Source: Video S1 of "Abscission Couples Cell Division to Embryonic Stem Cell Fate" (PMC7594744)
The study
The authors move mouse ES cells from medium that maintains naive pluripotency (2i/LIF) to N2B27 alone, which triggers exit from that state, then track single cells and their progeny to ask what role, if any, cell division has.

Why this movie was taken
It follows individual cells and their descendants in N2B27. E14 ES cells express REX1-GFP (green), a short-lived GFP made from the endogenous Rex1 locus and used as a reporter of naive pluripotency, and GAP43-mCherry (magenta), which marks membranes. Spinning-disk confocal, one Z plane, one frame per hour. Two panels show two separate examples, each starting about 1 h before the followed cell's first division. Printed labels mark divisions; D means daughter and GD granddaughter (D1-GD2 is a granddaughter from daughter 1). The left panel is black by the last frame. Other cells are also in view. Scale bars 10 µm.

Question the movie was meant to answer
How does REX1-GFP intensity behave over time in a followed cell and its progeny, relative to their divisions?

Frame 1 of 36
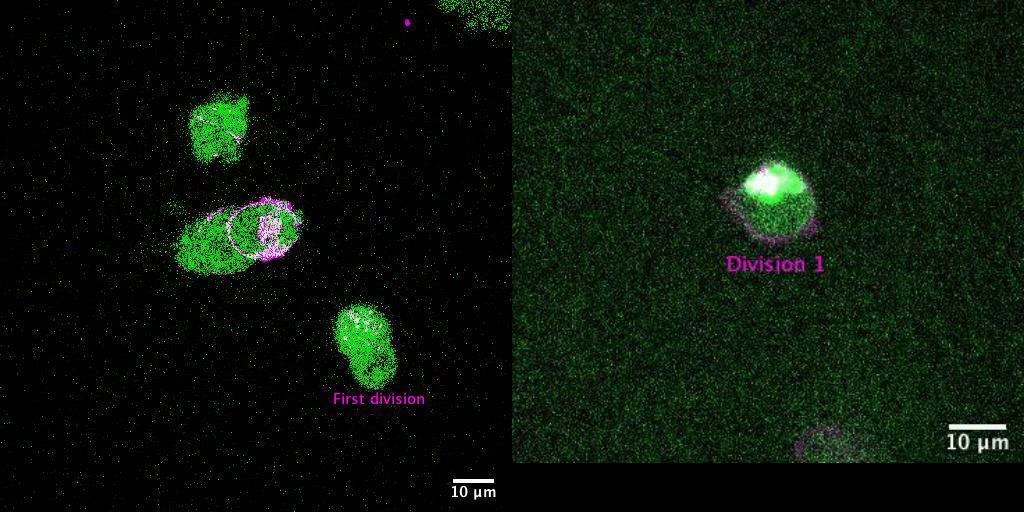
These are mouse ES cells leaving naive pluripotency. In 2i/LIF, MEK and GSK3 inhibition plus LIF-STAT3 signalling sustain a self-reinforcing network of factors such as Nanog, Esrrb and Klf4, which keeps Rex1 transcribed. In N2B27 those supports are gone, and in other work the network collapses asynchronously over roughly one to two days. Because the reporter GFP is short-lived, its level follows recent Rex1 locus activity with a lag of hours. Division by itself splits the GFP between daughters without greatly changing its concentration, so a sustained fall in intensity would mean that synthesis has dropped. The experiment asks whether that fall is tied to division or simply to elapsed time.

At this point the followed cells still report the naive state. In the left example, the cell marked for first division is filled with REX1-GFP and has two lobes, so it may be about to divide or already dividing, although one plane cannot settle this; its neighbours are also positive. GAP43-mCherry outlines one neighbour strongly and labels an internal patch, probably trafficking membranes, while the marked cell carries little. In the right example, a lone, rounded cell concentrates both signals in a bright cap over a dimmer GFP-positive body; the cap's identity is uncertain.

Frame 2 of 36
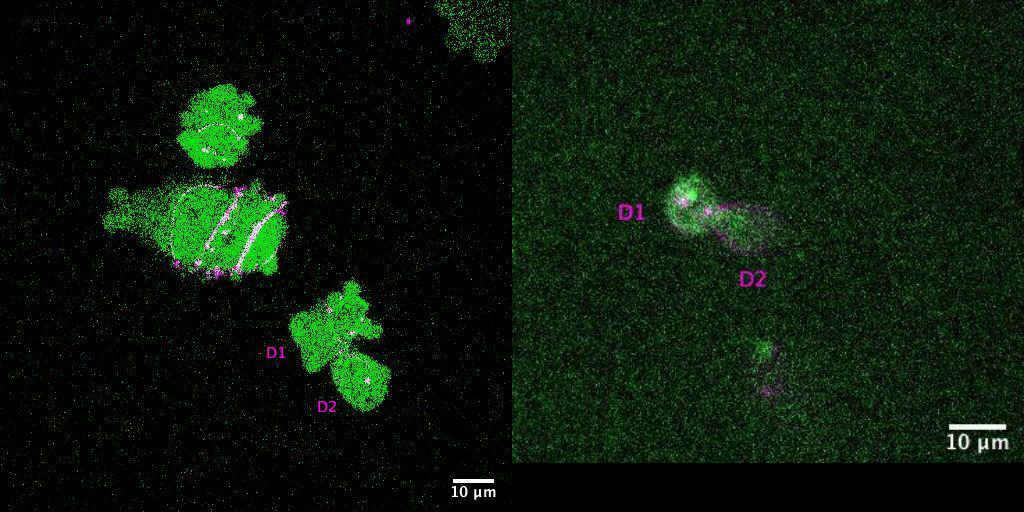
Both followed cells have completed their first division, and their daughters still carry REX1-GFP, so neither division has visibly shut the Rex1 locus off. On the left, D1 and D2 are about as bright as their mother, as expected if cytokinesis shares out GFP and cytoplasm together while synthesis continues or existing protein has yet to decay. The mother's two lobes now fit a cell in or near cytokinesis.

The left view cannot time anything beyond that, because the picture shown for this hour is the same exposure as one shown elsewhere in the movie. D1's rounded, bleb-like protrusions, D2's compact shape and the straight GAP43-mCherry contacts in the neighbouring cluster may therefore belong to another hour, and should not be read as how cells behave just after mitosis.

In the right example, the intense cap is gone; D1 keeps clear GFP and D2 is fainter. This is not yet evidence of unequal fate: D2 looks blurred and may lie partly out of the plane, and flattening after division would also dim both cells.

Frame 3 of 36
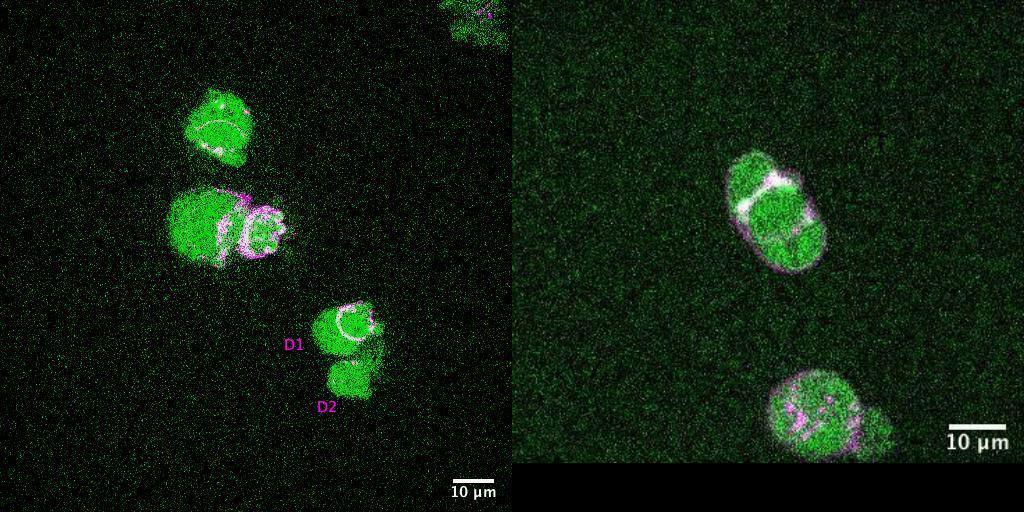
About an hour after the first division, the followed daughters still report the naive state: left D1 and D2 are compact, and their REX1-GFP is close to their mother's before division. That argues against an abrupt shutdown at mitosis, although the reporter's lag could hide an early fall in transcription. A curved GAP43-mCherry boundary in D1 could be a membrane fold or an overlapping cell. Because the left picture for the preceding hour is unsafe for timing, the daughters' smooth outlines are best compared with the rounded mother, and they give no evidence that protrusions have been withdrawn. In the adjacent cluster, a small, ragged, GAP43-rich cell has dimmer GFP, perhaps from blebbing or stress.

In the right example, a smooth oval colony now shows clear GFP and a strong GAP43-rich contact, while a large positive cell appears where only faint patches lay. The plane probably shifted, so D2's earlier dimness is poor evidence of lower expression. Without labels, I cannot assign the daughters, and the extra compartments do not establish another division.

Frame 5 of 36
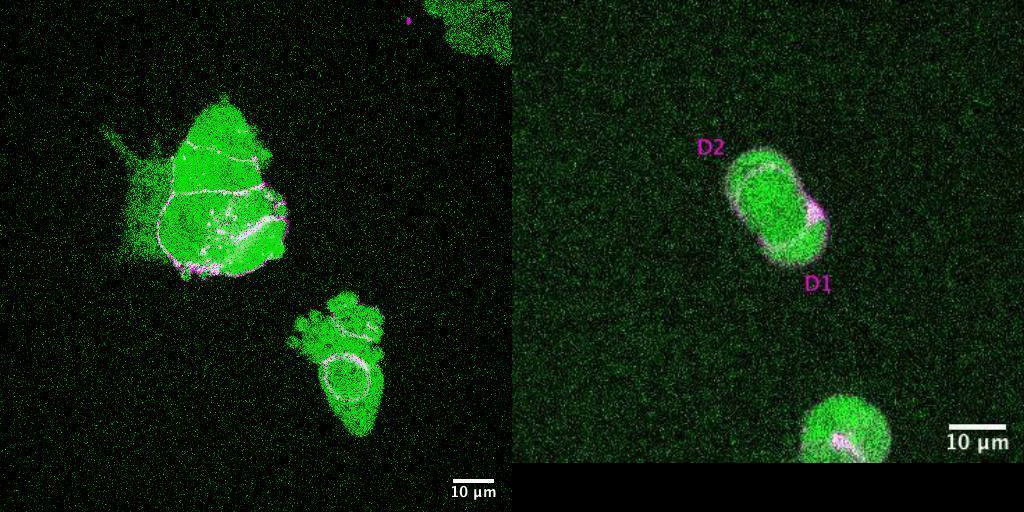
About three hours after the first division, the cells remain in the REX1-GFP-high state while they bleb, spread and adhere. The signal has risen since two hours ago, by roughly a tenth in the left groups and a quarter in the right one. Focus and thickness could contribute, but in other work the mean of a similar reporter also rises slightly before it falls (PMC5399622). There is still no sign of loss triggered by mitosis. In the right example the labels return, and D1 and D2 have similar GFP within one compact oval, so D2's early dimness was not a lasting difference; a third outlined compartment lies between them.

The left neighbours have crawled together into one colony. The upper group has joined the middle cluster, and thin GAP43-mCherry lines now mark their shared contacts, probably held by E-cadherin. A dim lamella with a slender extension is probably thin cytoplasm, not a REX1-low cell.

Rounded bulges now cover one end of the left followed group. They look like blebs, which ES cells leaving the naive state produce intensely before they spread, a sign of weak membrane-cortex attachment (PMC7875115). The group's GAP43-rich ring probably outlines one cell pressed against or over another.

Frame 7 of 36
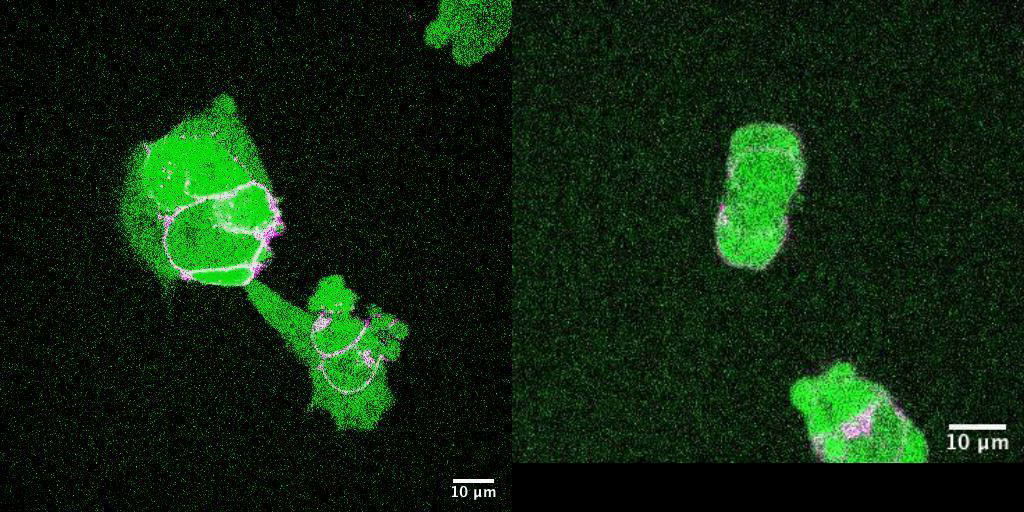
The followed cells remain REX1-GFP-positive about five hours after the first division, so naive-state reporter expression has outlasted that mitosis by several hours. The left group looks slightly less densely bright, but it is also spreading, and thinner cytoplasm would dim GFP without lower Rex1 activity.

What changes clearly is adhesion. Within the last hour, the left followed group has sent a broad, GFP-filled process to the neighbouring colony. Its taper toward the colony suggests actin-driven protrusion from the followed side. The colony has meanwhile rounded up, with strong GAP43-mCherry outlines between cells, probably as cadherin contacts and cortical tension draw it together.

In the right example, a round GFP-positive cell with little GAP43-mCherry bulged from a pair sharing a straight contact, then the group became an elongated row. A third cell may therefore be present, making my D1-D2 comparison less secure; mobile contacts, rather than a new division, could explain the rearrangement.

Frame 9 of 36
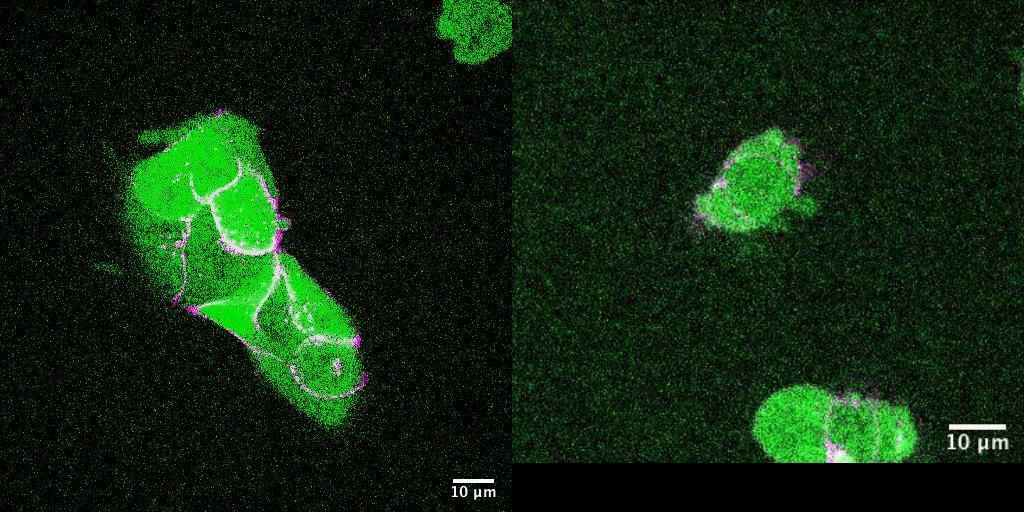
The followed daughters on the left have been incorporated into the neighbouring colony about seven hours after their first division, and they remain clearly REX1-GFP-positive. The bridging process first thickened while D2's side threw out a forked extension. Within the next hour the extension and lobed protrusions were gone, and the gap had closed along continuous GAP43-mCherry-lined contacts. Adhesion, probably through E-cadherin, may be replacing free-edge protrusion as the cells join.

Inside the colony, two compact bright cells briefly met across a thick, straight contact that was then lost. Both probably existed beforehand, so neighbour exchange fits better than division. GFP now varies between cells, with spread cells dimmer than compact ones; thickness could explain this as easily as Rex1 activity.

In the right example, the row has compacted into an oval, then become ragged, with a round cell overlapping brighter cytoplasm. GFP looks somewhat lower, but this shape change could cause that, and no new division is evident.

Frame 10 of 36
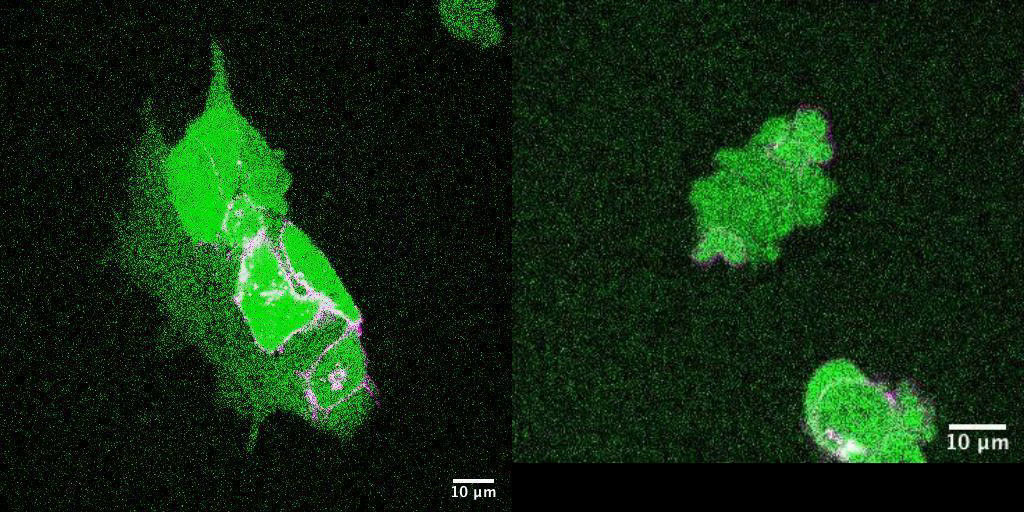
The cells have gone back to spreading while still REX1-GFP-positive about eight hours after the first division, and neither followed group shows a new division. On the left, a broad, faint sheet of cytoplasm now flanks the colony and ends in fine points, while one cell at the colony's tip has extended a long tapered process. Actin-driven protrusion onto the substrate probably accounts for both, so the sheet's faint GFP is better read as thin cytoplasm than as naive-state exit. Two central cells remain bright and angular, with thickened GAP43-mCherry contacts and internal puncta, perhaps folded membrane or endosomes. Free-edge protrusion therefore continues after the groups joined.

In the right example, the whole surface has broken into rounded bulges and the group's area in this plane has grown by about three-quarters in an hour. These look like blebs rather than crawling protrusions, with GAP43-rich ones at both ends. In other work, ES cells leaving the naive state pass through intense blebbing before they spread, which fits weakened membrane-cortex attachment (PMC7875115). The group's GFP has slipped only a little during this expansion, so it remains clearly positive. In the neighbouring cluster, one cell now curves around another as their contact bends, suggesting rearrangement.

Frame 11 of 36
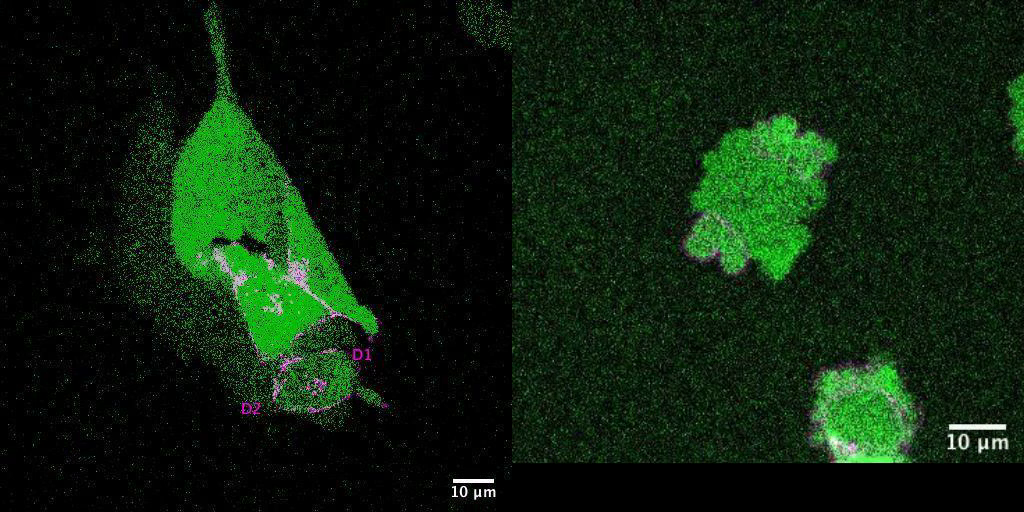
The followed daughters on the left sit in the dimmer part of their colony but keep REX1-GFP about nine hours after their mother divided. The returned D1 and D2 labels lie beside the cells at the colony's tail, although which outline belongs to which daughter is unclear. The whole panel looks faded, background included, because its display is darker at this hour, so the apparent drop should not be read as a fall in expression. The contrast within the colony is safer: the GAP43-mCherry-outlined tail cell is dimmer than the bright cell touching it, as it already was an hour ago. Cell thickness or height could explain this as easily as lower Rex1 activity. No second division is visible, though the tail cell has rounded.

The upper cells have stretched into a smooth teardrop, and a gap has opened against the central cell, suggesting that traction is pulling a contact apart.

On the right, the group keeps its blebs and similar GFP, showing neither loss nor division.

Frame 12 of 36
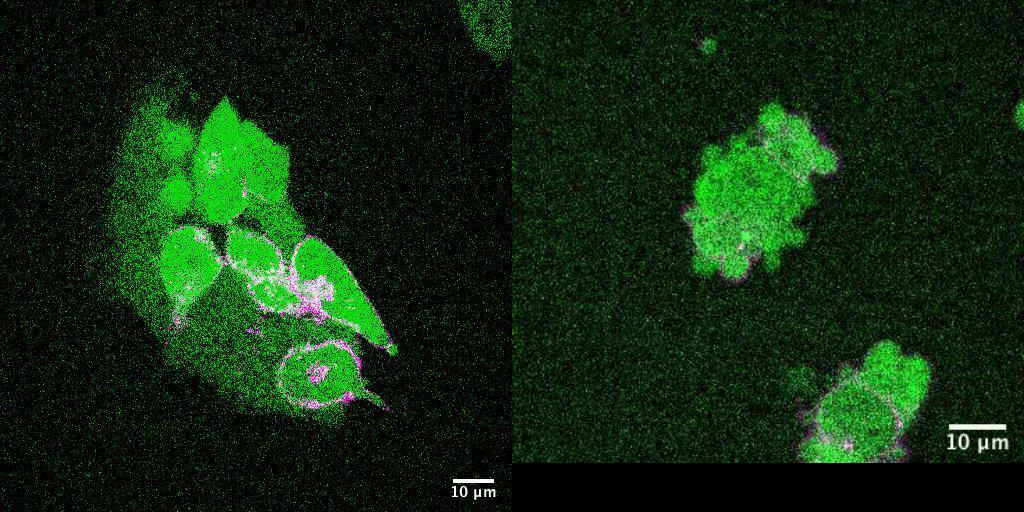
The cells at the colony's tail have not shut off REX1-GFP. About ten hours after the first division, the rounded tail cell, one of the candidates for D1 or D2, is close to its brightness of two hours ago within a full GAP43-mCherry outline, and much nearer to that of its bright neighbours. The adjoining area remains faint and the daughters are unlabelled here, so individual daughters cannot be compared.

The rest of the left colony has loosened. The long tip process has retracted, and the smooth teardrop has resolved into separate rounded or tapered cells joined by narrow contacts. Actomyosin tension may be pulling contacts apart, though a plane shift could also expose the boundaries. Two small cells share a contact near where one angular cell lay; a neighbour's division is possible, but unproven.

On the right, the followed group keeps its lobes and similar GFP, with no division evident.

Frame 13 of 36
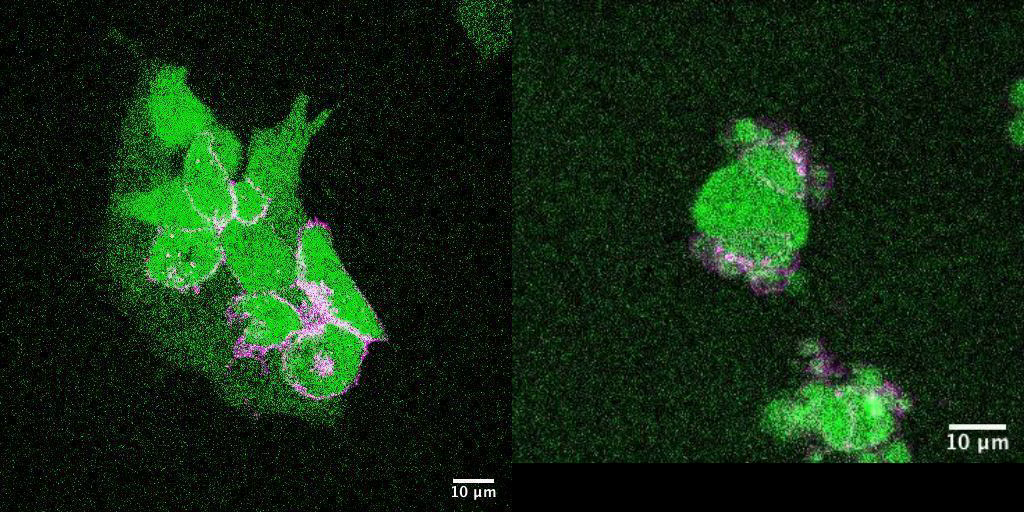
The left colony is exchanging neighbours while its cells stay REX1-GFP-positive, so extensive remodelling about eleven hours after the first division has not brought clear reporter loss. The rounded tail cell, a candidate daughter, has rejoined the colony along a thick GAP43-mCherry-lined contact, closing the gap beside it; last hour's loosening was therefore not general. Higher up, cells have spread apart and one has sent out a forked protrusion. Its dimmer GFP probably reflects thin cytoplasm. The tapered cell has drawn in its tail and rounded up, but rounding alone does not establish mitosis. The small pair is no longer recognisable, so a division there remains unsupported.

In the right example, the followed group now has a smooth, GFP-rich body, with dimmer, GAP43-rich lobes confined mainly to its two ends. Pre-mitotic rounding, compaction or a plane shift could each explain this. The neighbouring cluster shows a thin membrane across a formerly undivided rounded profile: possibly a division, possibly overlap.

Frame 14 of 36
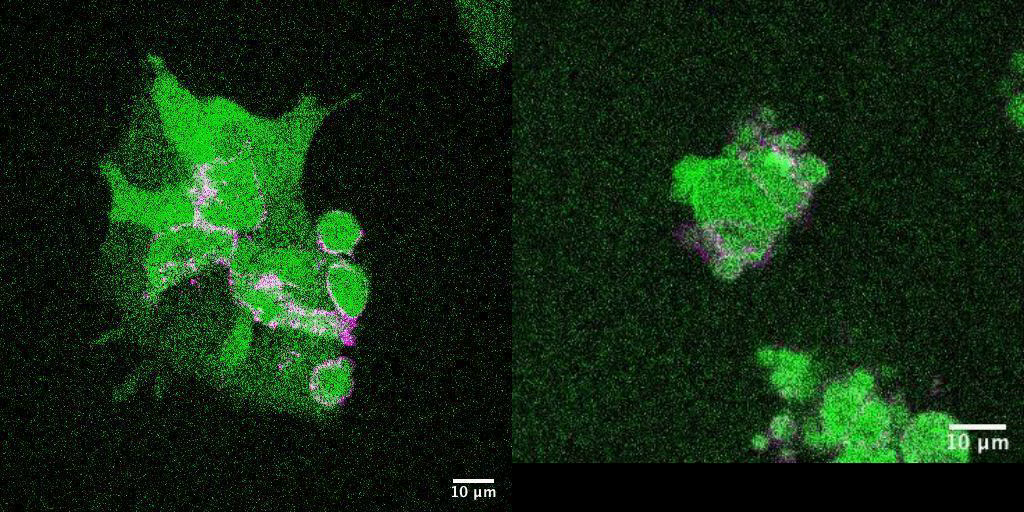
The left colony is loosening at its tail about twelve hours after the first division, and its brightest cells have begun to lose REX1-GFP. Their signal is down by almost a tenth in an hour and about a sixth from its level four hours ago, while the colony's area is nearly unchanged. The drop is small enough for focus or bleaching to explain, but a slowing of Rex1 synthesis is possible.

Three small, rounded cells now sit along the colony's edge, two of them next to each other, where a tapered cell and the large tail cell lay an hour ago. Division could yield such small cells, and the adjacent two could be sisters, but no division label appears. Cells pulling free and rounding, or a plane cutting nearer their tops, would look similar. All three keep clear GFP. Elsewhere cells have spread into pointed extensions, and much of the tail region is faint, probably thin cytoplasm.

On the right, the followed group has lost its smooth outline and become angular, with lobes again and similar GFP. Without a visible division, compaction or a plane shift now explains last hour's rounding better than mitotic entry. The neighbouring cluster has split into separate lobed cells, and the thin membrane that hinted at a division is no longer distinct.

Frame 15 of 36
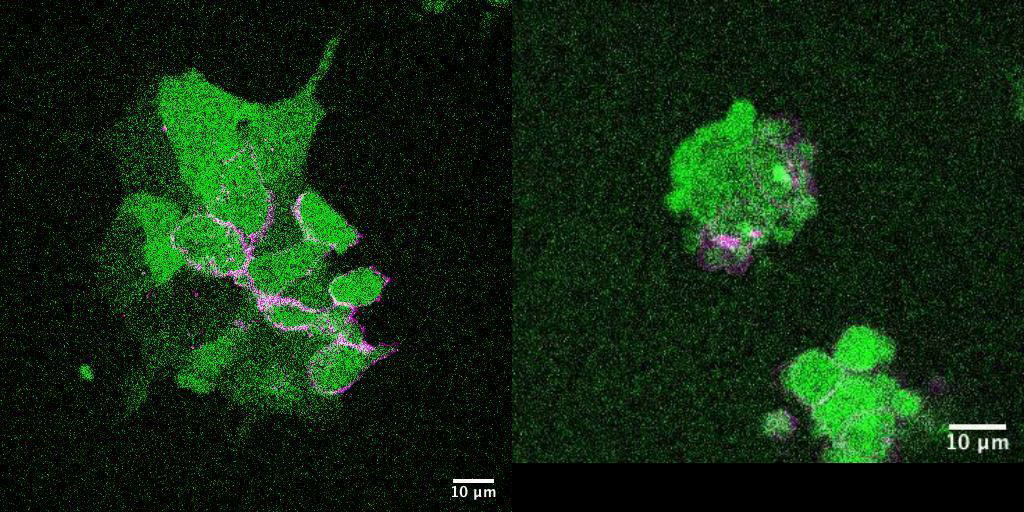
The left colony has started a broad, gradual loss of REX1-GFP about thirteen hours after the first division. Its brightest cells have dimmed by about a sixth in two hours, and so has the colony's total signal in this plane, while the area it covers is unchanged, so spreading alone does not account for it. All cells are still positive, and no second division of the followed daughters is marked.

Edge cells are respreading. The three cells that had rounded are now wedge-shaped or oval, and some have pointed tips. The lowest is tied into the colony by a thick GAP43-mCherry-lined contact, so the loosening there was partial. The adjacent two sit slightly apart, which neither supports nor excludes their being sisters. Further in, one cell has become a compact oval with a nearly complete GAP43 outline, while the top cells have spread into a sheet with a long process, probably pulled out by actin-driven protrusion.

On the right, the followed group has rounded again, keeping peripheral lobes and a GAP43-rich end. Because this shape has come and gone before, it is weak evidence of mitosis. The large, GAP43-poor part of the group remains bright. The neighbouring cells have clumped, two meeting along a straight contact, so their separation was also temporary.

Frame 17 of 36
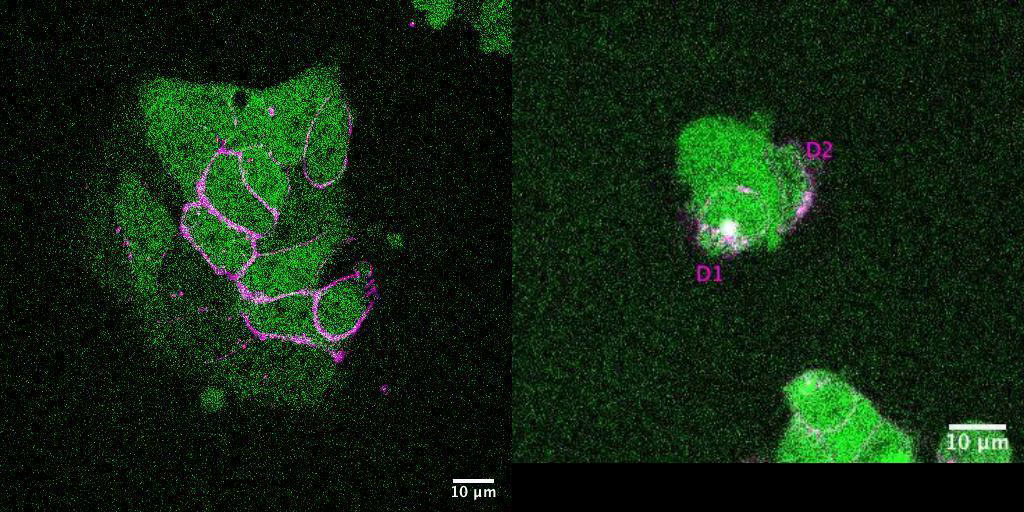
The left colony's REX1-GFP is now falling faster, about 15 hours after the first division: its brightest cells have lost over a third of their signal in four hours. Compact cells have dimmed along with spread ones while GAP43-mCherry outlines fell only slightly and look sharp, so spreading or defocus alone is a poor explanation, although bleaching of GFP could contribute. Reduced Rex1 synthesis with decay of the short-lived GFP would fit, and no second division of the followed daughters is marked. An hour ago D2's label lay in the faint tail region and D1's beside brighter, outlined cells, but one plane cannot show that they differ in state. The edge cells have meanwhile been drawn in, the long process has retracted, and continuous contacts now run through the colony.

On the right, D1 and D2 are the GAP43-rich cells at the group's margin. D2 is clearly dimmer than the large, GAP43-poor cell beside them, while the outlined cell beside D1's label is about as bright as that neighbour. Earlier readings of the whole group's GFP therefore leaned on a neighbour and said little about D2. The intense spot at D1, bright for both markers, may be compacted membrane or debris.

